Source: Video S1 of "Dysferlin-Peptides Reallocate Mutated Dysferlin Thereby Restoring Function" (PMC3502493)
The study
Dysferlin is a muscle membrane protein involved in calcium-dependent repair of small sarcolemmal wounds; its mutations cause limb girdle muscular dystrophy 2B. The authors add short dysferlin-derived peptides, coupled to the cell-penetrating peptide TAT, to patient myotubes and test where mutant dysferlin goes and whether membrane repair changes.

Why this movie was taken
It is the no-peptide condition of the laser wounding assay; companion movies show nonsense peptide, specific peptide and normal myotubes. A cultured primary human myotube from a patient carrying DYSF p.G299R (compound heterozygous with c.855+1delG) sits in Tyrode solution with 2.5 mM calcium and 2.5 µM FM1-43, a fluorescent dye (green) used to report dye entry through the wounded membrane. A 2.5×2.5 µm area at the cell boundary was irradiated with an argon laser for 37 s. Single panel, confocal, 63× oil objective. Methods give 24 images, one every 20 s, after injury; the file has 25 frames. No clock, scale bar or wound mark is visible in the two frames supplied.

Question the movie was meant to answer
Does FM1-43 fluorescence in the myotube change after a laser wound, where, and over what time?

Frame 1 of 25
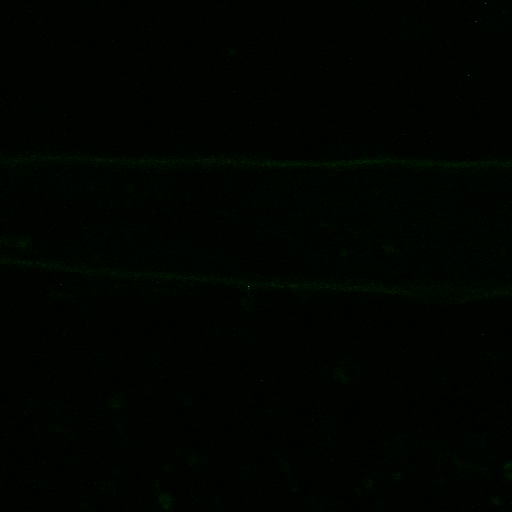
The subject is one multinucleated patient myotube, a long muscle cell bounded by its sarcolemma and bathed in calcium and FM1-43. This dye fluoresces weakly in water and strongly once inserted in lipid, and it does not readily cross an intact bilayer. An intact cell therefore labels mainly at its surface, while a torn one lets dye reach the abundant internal membranes, which brighten until the hole closes. In healthy muscle, calcium rushing through a small tear is thought to trigger vesicle fusion and membrane patching, with dysferlin acting as a calcium-sensitive, phospholipid-binding participant alongside partners such as annexins. This cell carries p.G299R plus a splice-site deletion; myotubes of this genotype have strongly reduced dysferlin, part of it aggregated inside the cell [PMC3274833]. The experiment asks how much dye enters after a laser wound, and for how long, without peptide.

At present the myotube largely excludes the dye: FM1-43 faintly traces its two long, roughly parallel edges, and the cytoplasm between them is nearly dark apart from a few barely visible bodies. A faint tuft just outside one edge is no brighter than specks scattered over the dish, so it is probably adherent debris. No stretch of sarcolemma is brighter than the rest and nothing has spread inward, so this is probably the intact cell before injury.

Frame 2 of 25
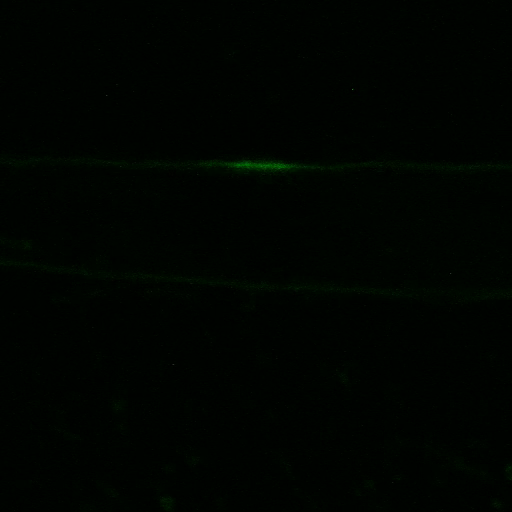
The sarcolemma has evidently been breached at one point on the myotube's edge, and FM1-43 is now loading into membrane there. A short stretch of that edge has become about five times brighter than in the previous frame, while the opposite edge and most of the cytoplasm are unchanged, so this is local dye entry rather than a general rise in staining.

The labelled zone is a spindle stretched along the cell boundary, with only a faint fringe reaching inward. Dye is probably being captured by membranes just beneath the surface before it can travel deeper. Calcium-triggered vesicle fusion or membrane folding could also add stainable lipid here, and this frame cannot separate the two. Frame 1 was probably the pre-injury image, so the 37 s irradiation may fall within this interval. Whether the tear is sealing cannot yet be judged.

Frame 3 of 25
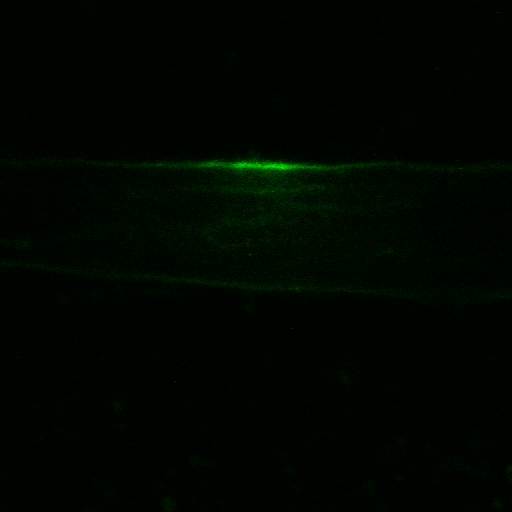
The tear is still passing dye, or passed enough before closing to stain the interior: FM1-43 has now moved past the surface and labels membranes across much of the myotube's width beside the wound. The wounded edge is more than twice as bright, and its label extends farther along the boundary both ways. This inward spread shows that dye capture just beneath the sarcolemma was only the first stage, and makes extra surface membrane alone an insufficient explanation.

The new label lies in faint streaks parallel to the cell's long axis, probably endoplasmic or sarcoplasmic reticulum aligned between contractile filaments. Deeper in, a curved band partly encloses a darker oval, possibly a nucleus outlined by its lipid-rich envelope. A small haze outside the wound may be extruded membrane.

The opposite edge also brightens, but almost only directly across from the wound, where its signal about doubles; toward the ends it hardly changes. A focus shift would sharpen the whole edge, so dye has probably already crossed the cell, adding interior glow at that edge and perhaps reaching the sarcolemma's inner face. Nothing yet demonstrates sealing.

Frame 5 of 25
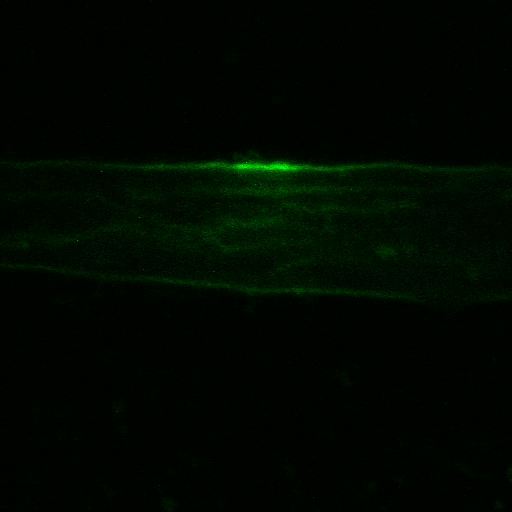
Dye is probably still entering through an incompletely sealed sarcolemma. FM1-43 label inside the myotube keeps rising, by more than half beside the wound and about threefold toward the ends of the visible segment, while the wound patch stays intense and below the recording ceiling. If the patch were only handing its dye to deeper membranes, it should dim. Slow binding of dye that entered earlier could also contribute.

The spread follows the cell's architecture: long streaks strengthen and lengthen parallel to its axis, as expected if dye is filling an aligned reticular membrane network. The dark oval keeps a brighter, partial outline, which supports a nucleus. A rounded body well away from the wound also brightens, perhaps a cluster of lipid-rich organelles.

Just outside the wound, the haze has grown into small lobes, probably blebbed or shed membrane. The far sarcolemma brightens too, most strongly across from the wound and least toward the ends. That gradient suggests dye reaching the surface from inside, or spreading along it, rather than ordinary bath staining; a normal myotube in the companion movie shows almost no such rise. The intense patch itself has not lengthened, so the tear does not appear to be spreading.

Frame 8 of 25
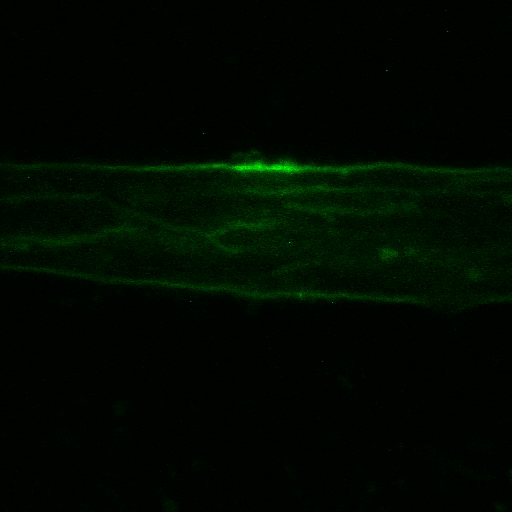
Dye appears to be moving along the myotube's internal membranes more than loading beside the wound. Over roughly a minute at the stated interval, FM1-43 label rises by about two thirds well along the cell on both sides but only about an eighth next to the injury, so staining is evening out along the axis. The hazy interior resolves into separate strands, as expected if dye concentrates in lipid and spreads through connected reticulum, though a slight focus change could also sharpen them. A forked strand now clearly bounds one end of the dark oval, which fits membrane parting around a nucleus but does not prove it.

The wound patch stays equally intense without lengthening, and stained lobes outside it grow, with a new one over its other half. The cell is probably blebbing or shedding damaged membrane; in other cells such shedding can accompany repair, but it can equally reflect a weakened cortex. Both distant edges also keep brightening in step with the cytoplasm beneath them, so internal dye probably reaches the sarcolemma there. Total uptake has not clearly stopped, and sealing remains unproven.

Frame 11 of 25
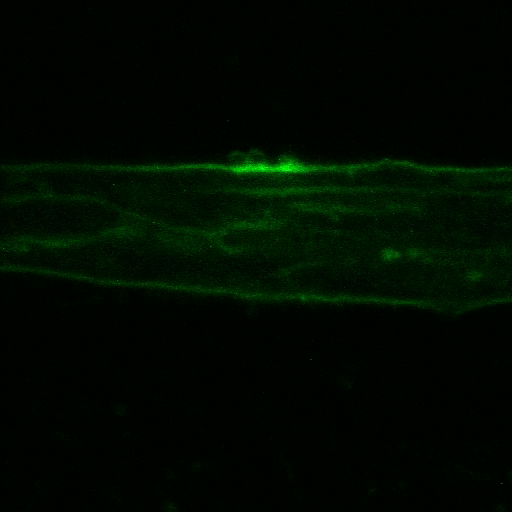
The wounded surface is still remodelling, while dye loading deeper in the myotube appears to have slowed. Over about a minute at the stated interval, the earlier haze outside the wound resolves into two rounded lobes with FM1-43-labelled rims and dim centres. This is what membrane-bounded blebs should look like, since the dye fluoresces in their lipid wall but not in watery contents. They still sit against the cell, so shedding is not shown. Over the wound's other half, a more solid, brighter mound has grown, probably folded or clustered membrane, or blebs too crowded to resolve.

The interior beside the wound gains only a few per cent, whereas the cytoplasm farther along still gains about a fifth, so dye is mostly being redistributed lengthwise. The small rounded bodies deeper inside become slightly more distinct. Slower loading could mean the tear is closing, but also that accessible membranes are nearing equilibrium with the dye. Farther along the wounded edge, the sarcolemma buckles gradually outward into a low peak without a bright patch, perhaps from local contraction or swelling rather than a second tear.

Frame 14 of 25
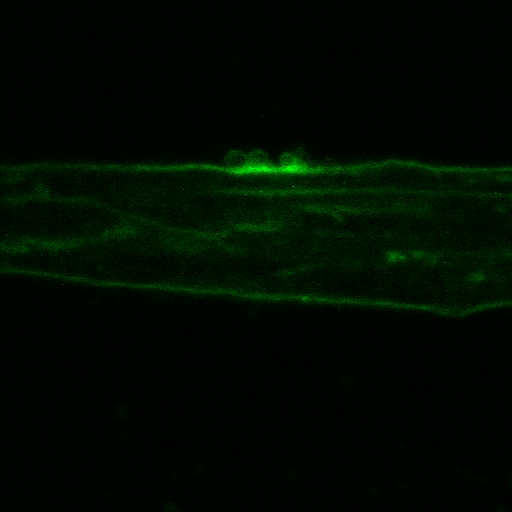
The wounded sarcolemma is still blebbing, while the myotube's interior has stopped gaining dye overall. Over about a minute at the stated interval, the two existing blebs round up and the outer one gains a clearer, nearly complete FM1-43-labelled rim. The solid mound beside them gradually resolves into a third rounded lobe with a dimmer centre, favouring a bleb on a membrane-rich base over folded membrane alone. Calcium entry probably loosened the cortex from the membrane here, letting internal pressure push it out. None has retracted or detached, but a faint tuft appears beside the third bleb in the last 20 s.

Label beside the wound falls by about a tenth while that toward the ends holds steady. Bleaching alone should dim both, so dye is probably leaving the wound region faster than it enters; a closed tear and near-equilibrated membranes would still look alike. The sarcolemma opposite the wound keeps brightening, so dye is still being redistributed, though sharper focus may add to this. A curved strand deep to the wound loses its lower arm, through membrane rearrangement or a small focus change, so such outlines are weak evidence for nuclei. The distant peak flattens into a broader swell without bright label, against a second tear.

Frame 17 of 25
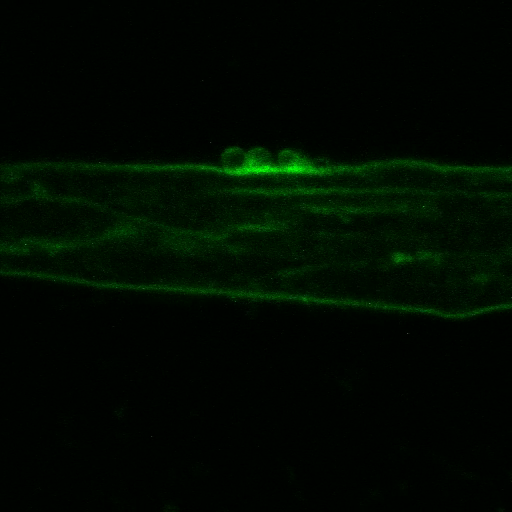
The wounded sarcolemma keeps blebbing slowly while the myotube's interior gains no further dye. Over about a minute at the stated interval, the outermost bleb grows about 15% taller, and its FM1-43 rim becomes brighter and nearly closed around a dark centre, so it holds mostly watery fluid. Its neighbour keeps a hazier interior, perhaps from internal membrane or a wall cut obliquely by the optical section. Growth needs extra membrane, probably drawn from the lipid-rich base. That base stays intense and lengthens along the cell by about a tenth, so membrane is still accumulating or spreading at the wound. The tuft beside the third bleb fades within 20 s, a brief event rather than a lasting bleb.

None of the three blebs retracts. In other cells, ordinary blebs are often pulled back over one to two minutes as a cortex re-forms beneath them [PMC4632591], so this cortex has probably not recovered locally, perhaps because calcium remains high. A faint small ring now sits beyond the third bleb, possibly a new bleb or a vesicle.

The distant swell only smooths. Continued blebbing therefore does not require detectable further dye entry, but it does not prove sealing either.

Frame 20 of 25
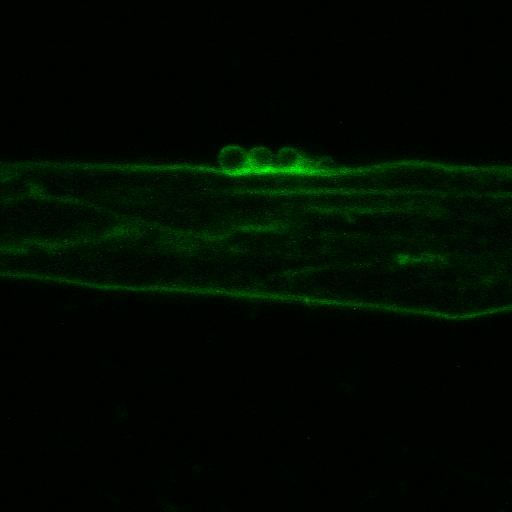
The wounded sarcolemma is still reshaping into watery blebs, while the deeper membranes take up no clear further FM1-43. Over about a minute at the stated interval, the outermost bleb enlarges only slightly. The other two show clearer rims around darker centres, so their earlier haze was probably overlying or crowded membrane that has since rounded up or left the optical section. The small ring beyond the third bleb persists and now adjoins the bright base, which has lengthened by another tenth toward it; this favours another attached bleb over a drifting vesicle.

Beside the third bleb, where a faint tuft came and went earlier, a clearer labelled lobe protrudes and is gone about 20 s later. It may have retracted, detached or moved out of focus, so some membrane here may be more dynamic than the three lasting blebs, which still do not retract.

The strands keep their brightness but move apart along the cell on either side of the wound, recently by one to two per cent a minute. The myotube may be relaxing or swelling slowly around the injury, which could also help to stretch the bleb-bearing base.

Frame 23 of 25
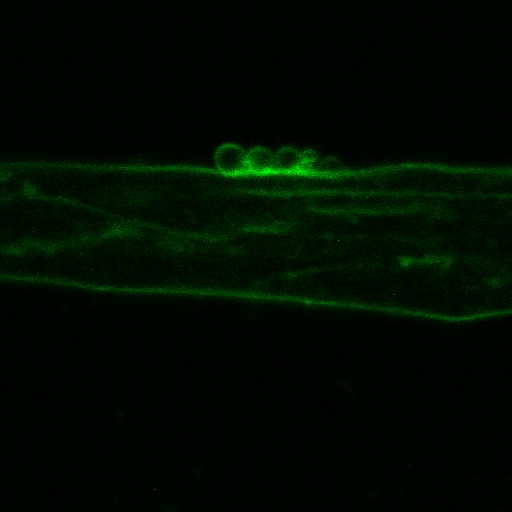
The wounded sarcolemma is still able to form blebs many minutes after injury, although the deeper membranes remain at their FM1-43 plateau. Within the last roughly 20 s of this interval, a small lobe with a labelled rim pushes out of the bright slope beside the third bleb, near where short-lived lobes appeared earlier. Such abrupt growth fits membrane suddenly losing its hold on the cortex and being inflated by cytoplasmic pressure, with the stained base probably supplying the lipid. A vesicle moving into focus could look similar, and whether this lobe lasts cannot yet be judged.

The outermost bleb keeps inflating, standing about a sixth taller around a darker centre, and the faint ring farther along becomes a clearer dome on the sarcolemma, strengthening the case for an attached bleb. The three large blebs neither retract nor detach. Since reticulum-like strands do not brighten as the new lobe forms, it brings no detectable fresh dye entry, so it probably reflects a weak cortex rather than a reopened tear.

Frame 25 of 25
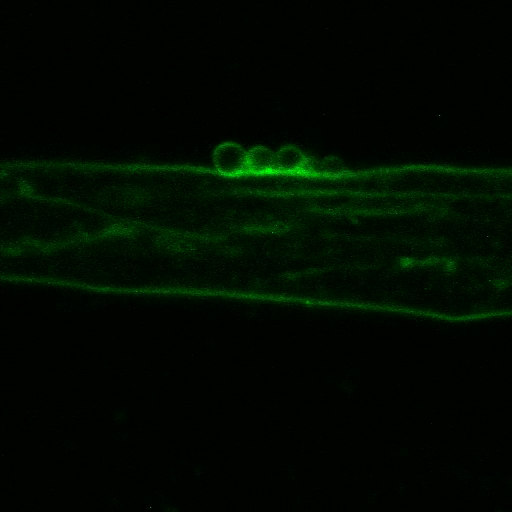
The myotube probably sheds a piece of membrane from its wounded surface, the movie's best evidence for shedding. The small lobe beside the third bleb moves outward within about 20 s, becoming a smeared tuft beyond the bleb's shoulder, and is gone 20 s later. Outward travel fits a vesicle tearing loose better than a bleb pulled back by a rebuilt cortex, so the earlier short-lived lobes may also have been shed, though movement out of focus could mimic all of them. Shedding could discard damaged membrane, but here it need not mean repair.

The three large blebs persist, the third slightly wider, and the neighbouring dome has a clearer rim. The reticulum-like strands do not brighten, so losing the lobe opens no detectable new leak.

Overall, FM1-43 rises at the wound first, spreads along internal membranes over the first few minutes, then plateaus, while the surface remodels until the end, roughly eight minutes after injury. The companion normal myotube also builds a stained mound at its wound but takes almost no dye inside, so internal uptake, not the bright surface outgrowth, distinguishes this dysferlin-poor cell. Whether and when its tear finally sealed remains unresolved.

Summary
The myotube's sarcolemma normally keeps FM1-43 out. A tear admits dye, which fluoresces once it enters lipid, while calcium entering through the same hole should trigger resealing. Myotubes of this genotype have strongly reduced dysferlin, a participant in that response [PMC3274833].

Times assume 20 s per frame, with frame 1 taken before injury. At first, dye faintly marks only the cell's edges. By frame 2, soon after wounding, one short stretch of sarcolemma has loaded strongly. Over the next two minutes or so (frames 3 to 8), label spreads inward and along strands parallel to the cell axis, probably reticulum. From about three minutes (frame 11), the interior gains little more: label beside the wound falls by about a fifth by the end, while that toward the ends holds steady.

The surface keeps changing. Haze outside the wound becomes three rounded blebs, later joined by a smaller dome, on an intensely labelled base that lengthens by roughly a third between frames 11 and 25. They probably form where membrane has lost its hold on the cortex. The large blebs persist to the end, roughly eight minutes after injury.

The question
Yes: FM1-43 fluorescence rises first at the wound, then inside the myotube. The movie answers where and when clearly, but repair only partly. Frames 1 and 2 show the local onset, frames 3 to 8 the inward and lengthwise spread, and frames 11 to 25 the interior plateau with a persistently bright wound. The far sarcolemma also brightens, first across from the wound and later toward the ends, so dye probably reaches it through or along the cell. Bath staining alone is unlikely, because the companion normal myotube's edges hardly brighten.

The normal myotube also builds a stained mound at its wound, yet its interior gains only about a tenth of its pre-injury surface signal, against more than twice that signal beside the wound here. The nonsense-peptide cell fills like this one; the cell given the matching peptide gains less. This fits defective early sealing here, but it is one cell per condition, perhaps at different gains. The plateau could mean a late-sealed tear or membranes near equilibrium with dye. In earlier work, dysferlin-deficient myotubes took up dye without regaining integrity within 280 s, while normal ones resealed [PMC3274833].

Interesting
1. The three large blebs never retract, and the outermost nearly doubles in height (frames 11 to 25). The cortex beneath them may not rebuild, perhaps because calcium stays high. Persistence is clear; the cause is a guess. Imaging actin, myosin and calcium in patient and normal myotubes would test it.

2. Dye favours long strands, which slowly move apart along the cell on either side of the wound, by about a tenth from frame 8 to frame 25. It may spread through continuous reticulum, while the cell around the wound relaxes or swells. I am moderately confident about reticulum and the stretch, less so about its cause or about a nucleus, because the dark oval's outline later fades. Reticulum and DNA markers, photobleaching a strand, and changing bath osmolarity would test this.

3. Small lobes appear and vanish beside the third bleb three times (frame 14, frame 19 and frames 23 to 25); the last moves outward first. This could be membrane shedding from one weak site. Confidence is low, since a lobe may simply leave focus. Faster three-dimensional imaging with an ESCRT-III marker, plus ESCRT depletion, would test it.

